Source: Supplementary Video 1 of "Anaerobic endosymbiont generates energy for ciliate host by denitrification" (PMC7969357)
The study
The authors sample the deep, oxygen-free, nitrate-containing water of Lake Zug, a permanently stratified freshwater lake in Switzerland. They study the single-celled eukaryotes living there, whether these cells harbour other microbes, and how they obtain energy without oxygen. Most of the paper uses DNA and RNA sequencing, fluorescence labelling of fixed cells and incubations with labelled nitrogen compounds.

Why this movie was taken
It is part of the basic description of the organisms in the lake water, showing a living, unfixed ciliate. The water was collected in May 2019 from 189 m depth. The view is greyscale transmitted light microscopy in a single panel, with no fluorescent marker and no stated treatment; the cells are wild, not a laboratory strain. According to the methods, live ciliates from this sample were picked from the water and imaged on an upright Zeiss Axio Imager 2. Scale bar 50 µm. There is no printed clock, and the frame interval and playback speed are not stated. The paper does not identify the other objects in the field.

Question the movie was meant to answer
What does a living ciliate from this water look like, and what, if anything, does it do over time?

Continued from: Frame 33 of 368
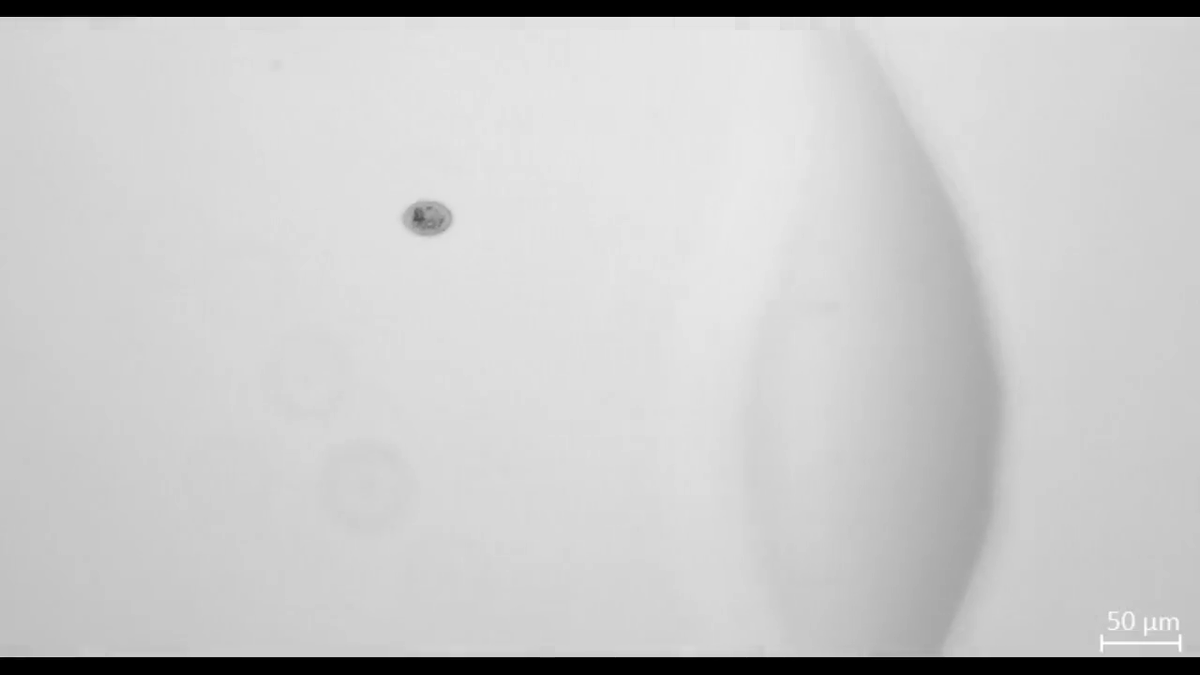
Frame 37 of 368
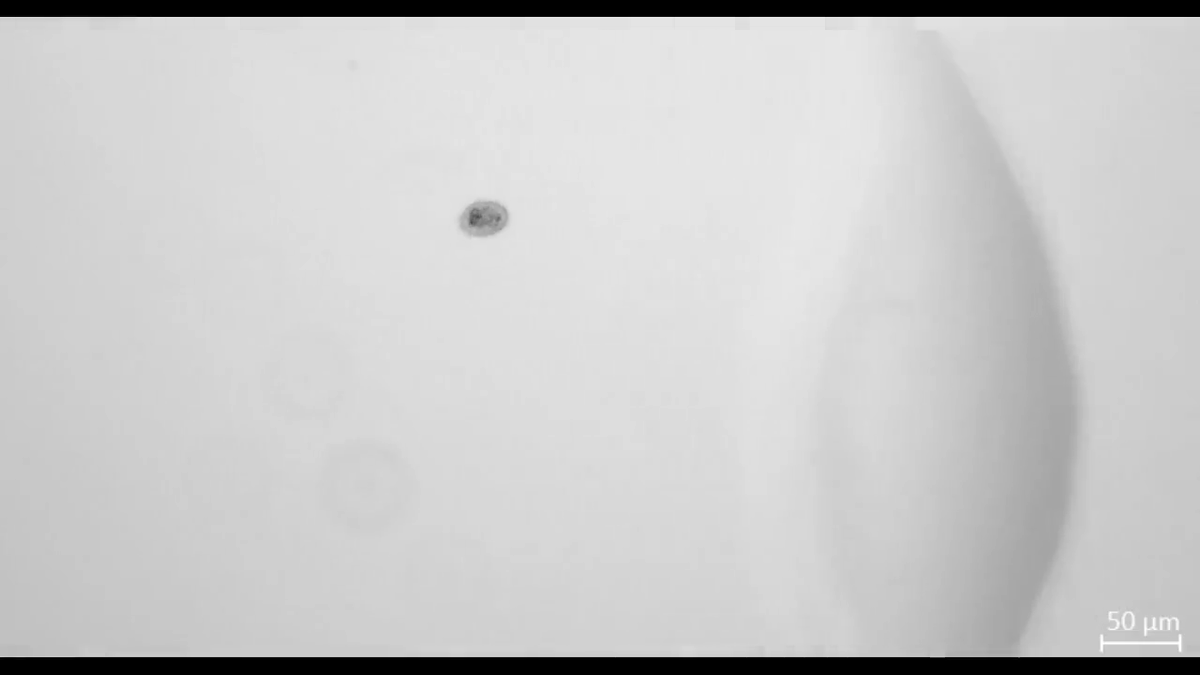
The ciliate candidate keeps swimming steadily, and its body now swings through level and tips the other way. Its leading end pointed to one side up to frame 25, lay level at 33, and by 37 slopes about 10 degrees toward the opposite side. The sideways drift seen last time stops in the same frames, as it should if the cell follows its own axis and that axis is changing sides. This looks more like the wobble of a rolling swimmer than a turn held in one direction.

Its slow slip is unaffected as the view movement picks up again. The movement of its surroundings grows from about 4 to 26 µm per step, yet the cell slips roughly 3 µm behind them each time, adding about 12 µm and bringing the total to nearly 100 µm. That suggests continuous ciliary beating without stops or backward bouts; a steady current could carry the cell but would not by itself swing its axis.

The inclusions spread from a clump at the leading end into darker patches reaching the trailing half, within the same oval outline. This is probably further rolling beneath a stiff cortex, though focus could contribute.

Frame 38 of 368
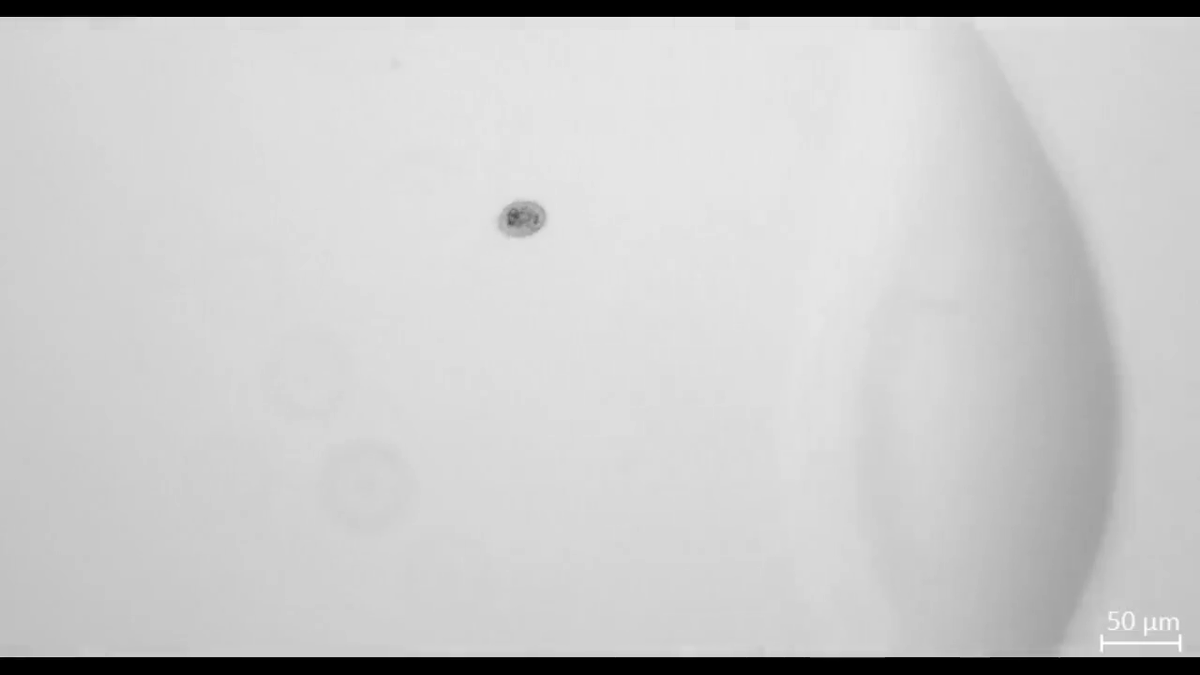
The ciliate candidate keeps swimming at the same slow pace, with no stop, reversal or turn. In this single step its surroundings shift by about 27 µm as the view moves while the cell shifts about 24 µm, so it again slips roughly 3 µm, bringing the total to just over 100 µm since frame 5. One more step at the usual rate fits continuous ciliary beating but does nothing new to exclude a steady current.

The cell holds its tilt, oval outline and course, with no measurable sideways drift. Its inclusions now look like separate finer spots rather than merged patches, still darkest toward the leading half. A little more rolling beneath the stiff cortex could do this, but so could a small focus change or motion blur, so this step alone is weak evidence for rolling.

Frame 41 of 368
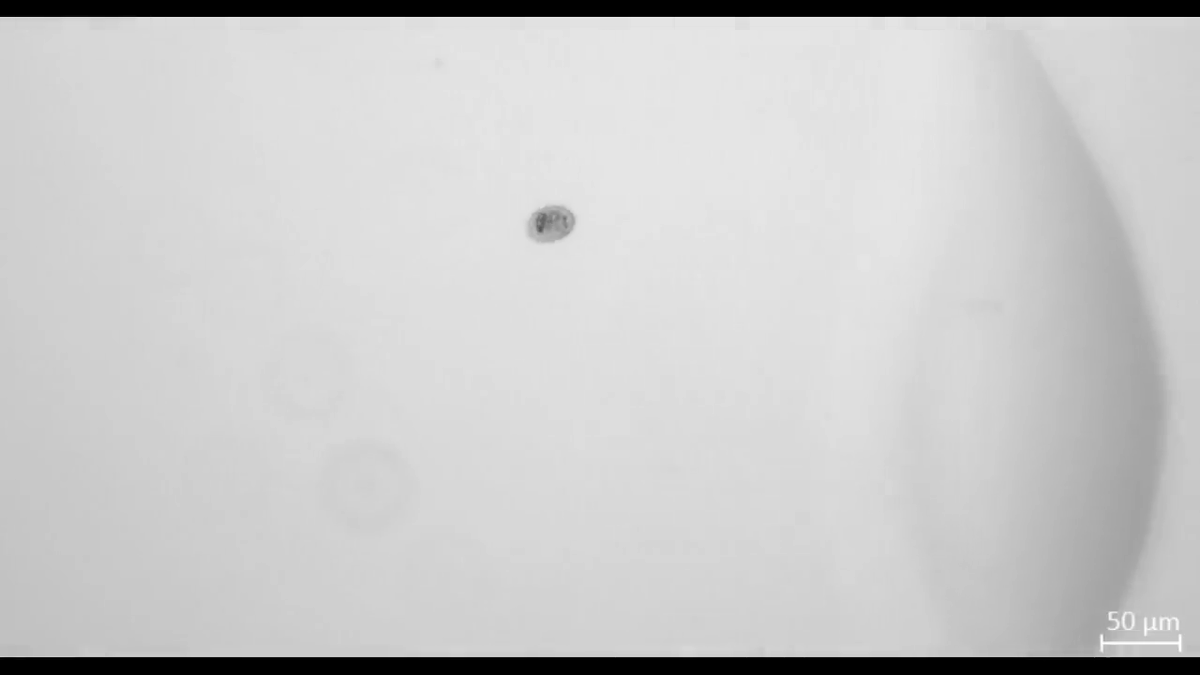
The ciliate candidate keeps swimming, and its sideways drift now runs opposite to that of frames 25–33. It moves about 3 µm toward the side to which its lowered leading end now points, while its surroundings stay level. Axis and path have thus swung together to both sides, which is what ciliary thrust along a wobbling body should give and what a uniform current would not.

The view again slows almost to rest. Its surroundings shift by about 18, 8 and then 2–3 µm per step, yet the cell slips roughly 3 µm behind them each time, and in the last step it moves slightly the opposite way to everything else. Its total is near 110 µm.

The inclusions form a dark upright bar at the leading end with spots trailing along one flank. About twenty frames ago, near frames 22–25, much the same bar and spots lay along the opposite flank, nearly as a mirror image. Seeing a fixed set of inclusions through a transparent cell from the other side would do this, so the cell has probably rolled about half a turn; streaming or focus would not readily mirror the whole pattern.

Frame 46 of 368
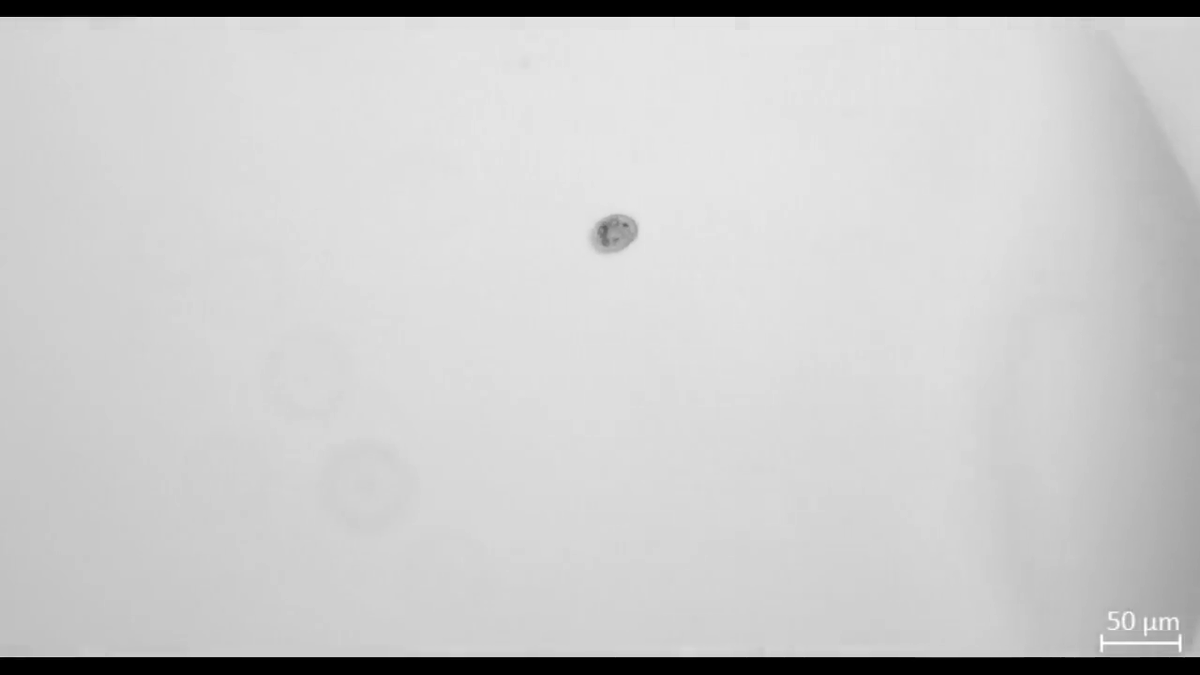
The ciliate candidate keeps swimming at its slow, even pace, and its path now bends more clearly in the direction its body points. Its surroundings shift by about 55 µm and the cell by only about 40 µm, so it again slips roughly 3 µm per frame, for a total near 125 µm, about four body lengths since frame 5. It also drifts sideways by about 5 to 6 µm, step by step, while the specks stay almost level.

Over the same frames its long axis tilts more steeply, with the leading end lower. Heading and path changing together is what ciliary thrust along the body axis should produce, and a uniform current explains it less easily, though cilia remain unresolved. This could be a gentle turn or one phase of a wobbling, helical path.

The upright patch and bars of inclusions open into a curved band at the leading end, with separate spots around a paler centre, resembling the arc seen at frame 11. The cell may have rolled a similar face back into view, but focus could also contribute.

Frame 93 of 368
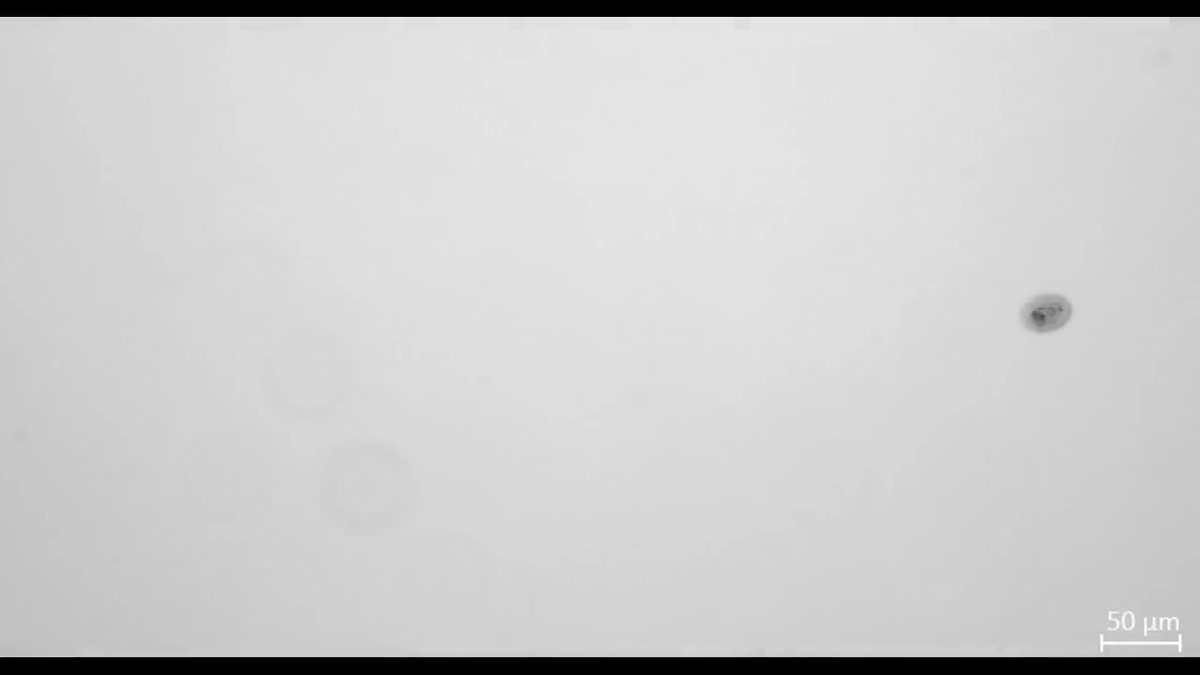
The ciliate candidate swims on without stopping or reversing, and its heading now visibly swings to and fro. A faint speck, if it is the same one throughout, shifts by about 400 µm as the view moves, while the cell shifts about 270 µm. That slip of roughly 130 µm keeps the pace near 3 µm per frame and makes about 255 µm since frame 5, over eight body lengths.

The steep tilt first levels out and sideways drift nearly ceases. The tilt then returns and the cell drifts roughly 40 µm toward the side its leading end points, before flattening again. This favours a wobbling, perhaps helical path over the single turn I considered at frame 46, and a uniform current would not produce it.

The arc of inclusions around a paler centre, seen at frames 11 and 46, reappears late with the steep tilt and then closes into a clump. Such recurrence fits rolling better than streaming, perhaps one turn every 35–40 frames.

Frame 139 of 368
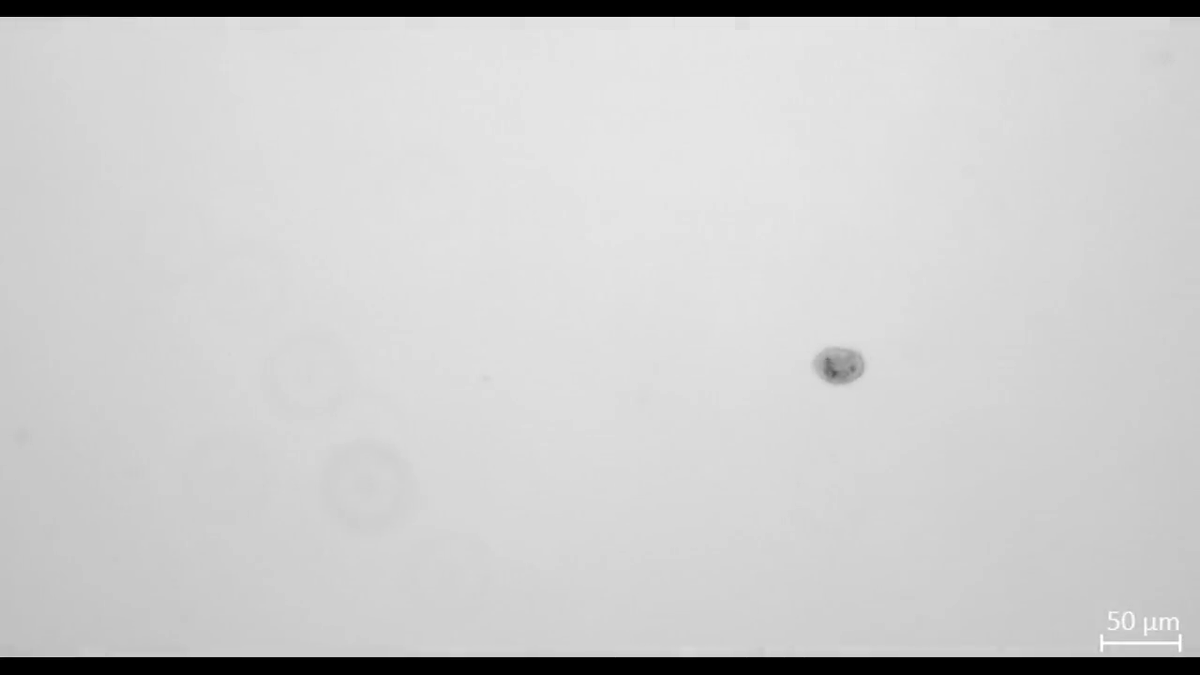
The ciliate candidate swims in what is very probably a helix, rolling once about every 38 frames. It covers roughly 135 µm at the same pace of about 3 µm per frame without stopping or reversing, making nearly 390 µm since frame 5, or about thirteen body lengths. The view now appears still, since the faint specks barely shift, although some may lie on the optics.

The cell first levels and travels almost straight. It then tilts steeply and drifts about 30 µm toward the side its leading end points to, before levelling again. The inclusions keep time with this swing: the clump with a trailing bar at frame 93 returns near frame 131, and the U-shaped group at frame 101 returns near frame 139. Matching cycles of pattern and heading make streaming or focus unlikely as the main cause.

Oblique ciliary beating probably drives both roll and advance, about 110 µm per turn. In other ciliates, helical swimming averages out left–right asymmetries, keeping the overall course straight.

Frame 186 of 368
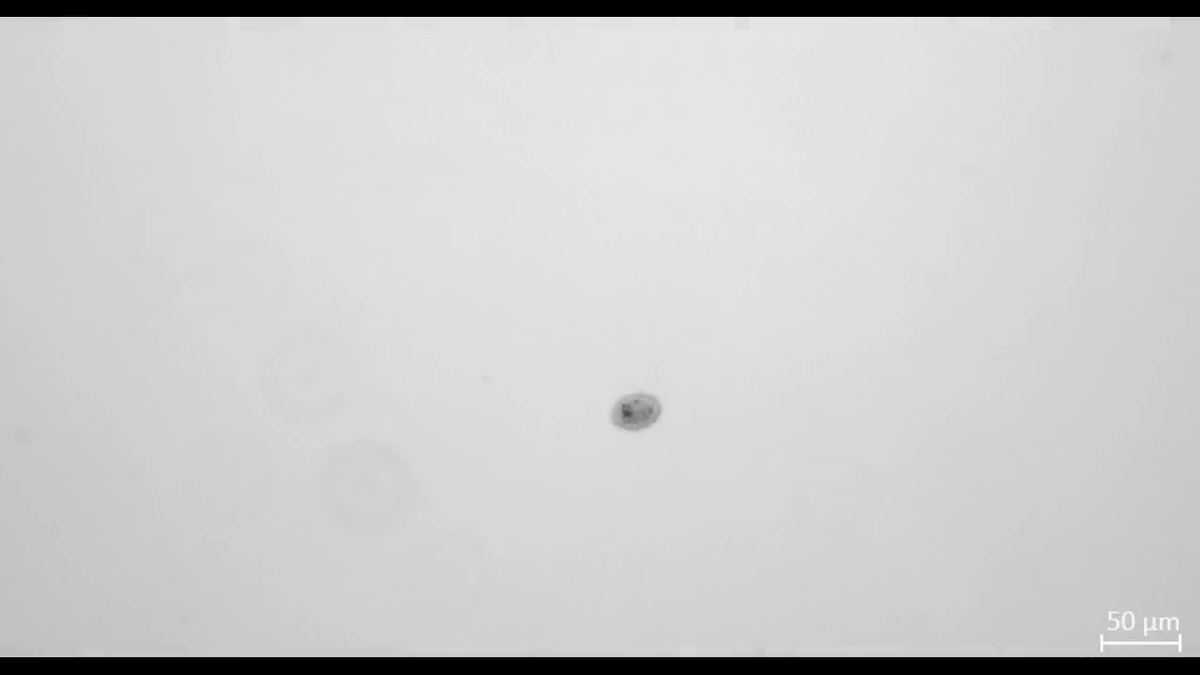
The ciliate candidate completes another turn of its apparent helix, with roll and heading still locked together. From the rhythm of about 38 frames, the U-shaped group of inclusions seen at frame 139 should return near frame 177, and a very similar group, with a level heading, is there at frame 178. By frame 186 the compact clump at the leading end resembles that at frame 147.

The cell advances about 130 µm at an even 3 µm or so per frame, reaching roughly 520 µm since frame 5, or seventeen body lengths. It starts level, tilts steeply around frames 155–163 while drifting fastest sideways, then levels. The drift, about 30 µm, goes the same way as in the last turn, so the mean course is probably a straight, oblique line with wobble around it.

Because the inclusions return to the same arrangement, they seem held in place rather than circulating quickly through the cytoplasm. Their identity, and the cell's metabolism, remain unseen.

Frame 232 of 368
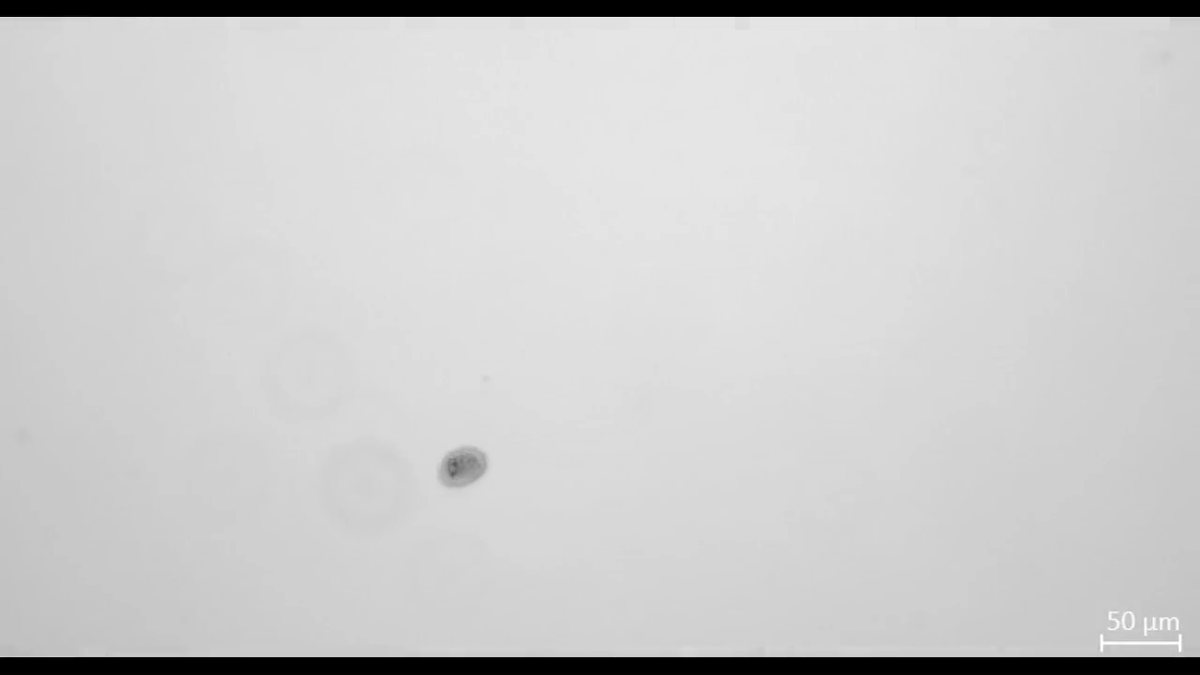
The ciliate candidate completes another turn of its apparent helix on schedule, which suggests that its ciliary beat has not changed in mode. The 38-frame rhythm predicted steep tilt near frames 193–201 and the U-shaped group of inclusions near frame 216. The cell does tilt most at frames 194–201, drifting sideways fastest between about 194 and 209. It then runs level, with a similar U-shaped group, at frame 217. By frame 232 the tilt is back, with an upright row of inclusions at the leading end much like that at frame 194.

Its path adds roughly 115 µm, making about 635 µm since frame 5, or 21 body lengths. The pace is even, at about 2.5 µm per frame, and one turn now advances about 95 µm, not the 110 µm I estimated earlier. That could be measurement error, slight slowing or movement out of the focal plane.

The cell neither reverses, pauses to feed nor changes shape. Such persistent swimming needs a continuing ATP supply, but its source remains unseen.

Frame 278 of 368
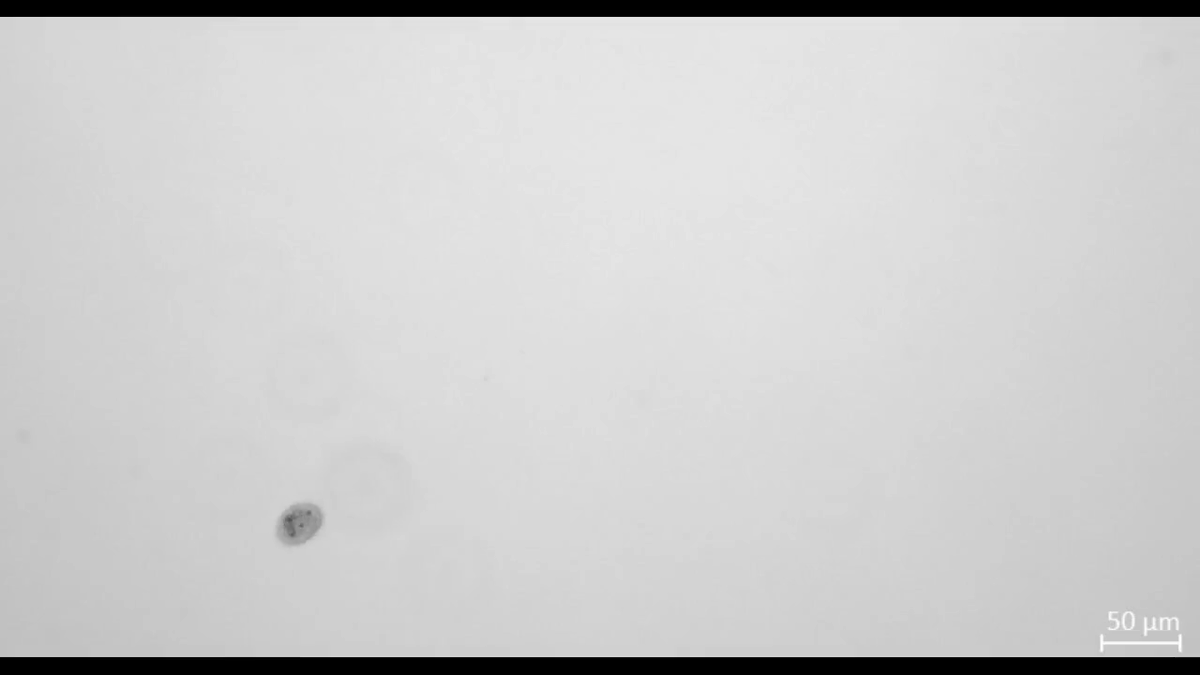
The ciliate candidate keeps rolling along its apparent helix, but toward the end of this interval the roll begins to fall behind its own rhythm. The U-shaped group of inclusions was due near frame 255 and is there, with a level heading and hardly any sideways drift. The upright row with separate spots, however, which should have returned near frame 274, matches best at frame 278, about 42 frames after its last showing at 236. The cell tilts steeply by frames 270–278 and drifts about 20 µm sideways in those last two steps, toward the side its leading end points.

The path adds about 110 µm, making roughly 745 µm since frame 5. Advance stays near 2.4 µm per frame, which is still about 95–100 µm per turn because the turn itself has become a little longer.

Slower advance came first and slower roll follows, so weaker or less frequent ciliary beating is one reasonable explanation; extra drag near the glass is another. Swimming up or down is possible, but the cell's outline and focus give no sign of it. The cell shows no reversal, feeding pause or shape change.

